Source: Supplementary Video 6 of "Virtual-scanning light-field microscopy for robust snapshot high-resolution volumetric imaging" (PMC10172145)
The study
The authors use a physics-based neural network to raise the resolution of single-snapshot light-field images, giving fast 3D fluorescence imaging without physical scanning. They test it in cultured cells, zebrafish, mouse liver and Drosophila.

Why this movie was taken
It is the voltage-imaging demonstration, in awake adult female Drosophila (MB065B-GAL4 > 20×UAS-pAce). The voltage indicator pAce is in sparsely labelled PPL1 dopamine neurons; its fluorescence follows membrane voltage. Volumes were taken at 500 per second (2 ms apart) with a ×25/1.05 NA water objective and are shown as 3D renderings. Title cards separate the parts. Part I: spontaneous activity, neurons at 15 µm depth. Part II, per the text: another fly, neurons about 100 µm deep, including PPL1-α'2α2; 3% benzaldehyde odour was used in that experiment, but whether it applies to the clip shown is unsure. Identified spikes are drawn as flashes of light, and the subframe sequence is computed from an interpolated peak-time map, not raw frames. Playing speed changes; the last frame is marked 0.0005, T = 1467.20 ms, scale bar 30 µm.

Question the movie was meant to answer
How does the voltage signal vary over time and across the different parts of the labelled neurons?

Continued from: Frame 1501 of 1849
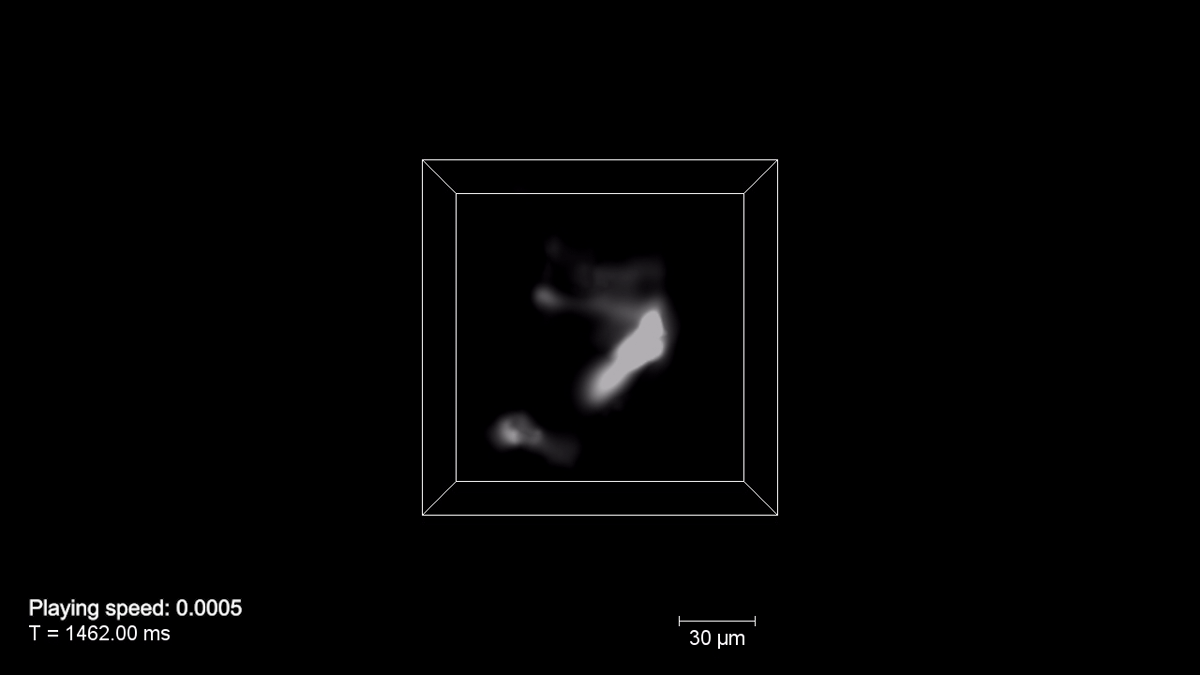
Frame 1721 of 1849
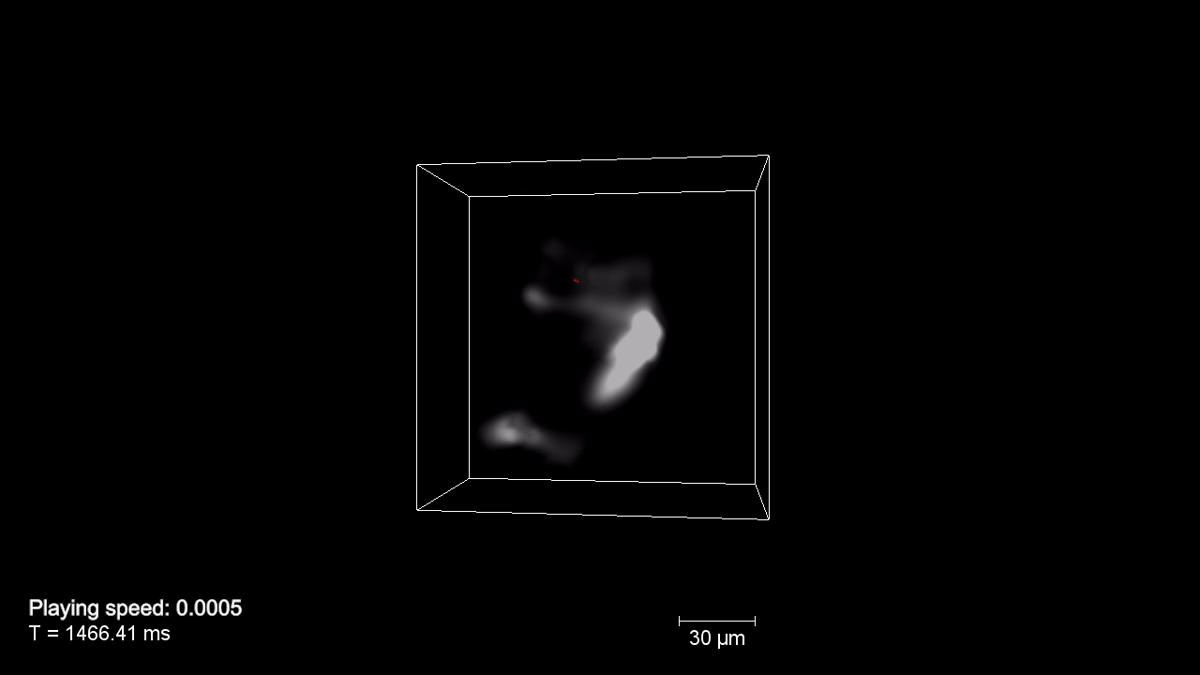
A single spike now sweeps through the labelled arbor, its peak spreading outward in two directions over about 2 ms. The first mark is a small patch in the diffuse branches between the swelling and the dense region (T = 1462.64 ms), followed within about 0.2 ms by the dense region's nearer end. By 1463.44 ms most of the dense region and its adjoining branches are marked together. One edge then runs along the dense region, standing as a narrow band near the far end at 1464.17 ms and covering its tip by 1464.97 ms. The other moves out through the diffuse branches, and the swelling on the thin process is marked from about 1464.6 to 1465.8 ms. Only a speck remains at 1466.41 ms.

The spike probably starts in or rapidly invades the dense region, then reaches the swelling late, as a passively filtered copy would. The small patch that peaks first is too dim in pAce, and leads by too little against the 2 ms volumes, to be called the starting point. Near the tip the peak advances only about 5–6 µm in 0.8 ms, far slower than the conduction I assumed; capacitive loading of fine branches or interpolation error could explain this. Marks here show peak timing, so their loss does not mean repolarisation. The separate structure stays unmarked, so it may belong to another cell.

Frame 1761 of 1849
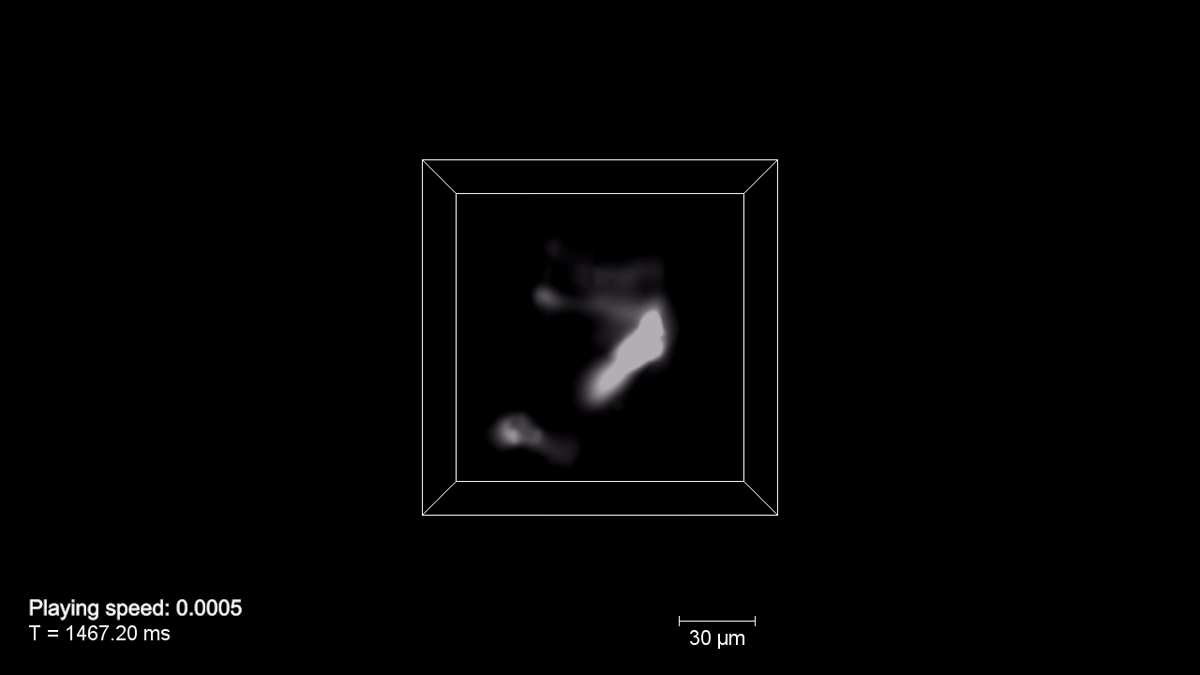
The spike's peak has now passed through every part of this arbor where one was detected. The last site is a tiny speck in the diffuse branches near the swelling, still marked at T = 1466.41 ms, barely visible at 1466.57 ms and gone by 1466.65 ms. Nothing is marked from then to 1467.20 ms. The speck could be a fine side branch whose membrane charged late, but one so small and so dim in pAce may equally be a noisy peak-time estimate.

From the first specks to the last, peaks span about 4 ms, only two raw volumes, with most of the arbor peaking within about 2 ms. The broad order, dense region before swelling, is therefore more trustworthy than any local speed. The membrane is probably repolarising through potassium current, though peak-time marks cannot show that. The separate structure was not seen to join the spike, which still favours another cell or too weak a signal there.

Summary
PPL1 dopamine neurons fire brief spikes that differ in extent between cells and between parts of a cell. In other work, their dopamine changes mushroom body synapses during learning, and PPL1-α'2α2 fires spontaneously at about 6–10 spikes per second (PMC5830414). In the first fly, both groups fired repeatedly through the 5 s. Sampled every 16 ms, the three-soma group's arbor was marked at about 63 of 312 moments and the two-soma group at about 32. The arbor fired broadly ten times, nine of them before 1.8 s (T = 90 to 1755 ms) and once at 2845 ms, and otherwise in confined patches. In the two-soma group the side-branch soma was marked 15 times and the far-end soma eight times, never both clearly at once, so they are separately firing cells. Both groups were marked together 15 times. Clear marks did not persist at the same site for 16 ms, probably because of potassium-driven repolarisation. In the second fly, one spike's peak appeared in a small patch and the near end of the dense arbor by 1462.80 ms, across most of it by 1463.44 ms, and at its tip and the swelling by 1464.97 ms. The last speck was gone by 1466.65 ms. Whether odour evoked this spike is unknown.

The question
The movie answers this partly. Over time, voltage spikes are brief and irregular, with pauses of up to about 0.2 s at the moments sampled (notes at frames 289, 741, 945 and 1249). Across space, arbor, neurite and soma are often marked apart: the side-branch soma was marked with its arbor in seven of 15 events (289, 381, 953) and alone in others (457, 1249). The three-soma group's somata are rarely marked, and mostly not when its arbor is (289, 1021, 1249). In the second fly, most of the dense region peaks before the swelling (1721, 1761). True firing rates stay unknown because only about one volume in eight was sampled. Subthreshold voltage is not drawn, and no traces are shown. The peak order spans about two raw volumes, so it depends on interpolation.

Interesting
1. Soma and arbor marks often come apart. The groups may differ in spike initiation site, neurite length or channels, or only in sensor signal; a strong soma mark at 4301 ms shows that lack of sensor does not explain all of it. Confidence in the pattern is moderate, in the cause low. Paired soma recording and axonal pAce imaging would test it.

2. The three-soma group's arbor shows both broad and confined events, and broad ones became scarce after 1.8 s. Different neurons probably contribute, and their joint firing may fall off, though branch failure or declining signal-to-noise could look the same. Confidence is low to moderate. Single-cell labelling combined with a dopamine sensor would separate these.

3. The groups were marked together 15 times where about six would be expected by chance, and no shift of one group's times against the other matched that count. Strong marks alone show a smaller excess. The far-end soma coincided with the opposite arbor in five of its eight events. Most PPL1 neurons send axon to both hemispheres (PMC4273437), so one bilateral neuron seen at two places is a simple explanation if these are paired clusters; shared input, coupling or an imaging artefact common to the field remain possible. Confidence that the overlap exceeds chance is moderate, in the cause low. Full 500-per-second traces, and labelling one neuron, would test it.

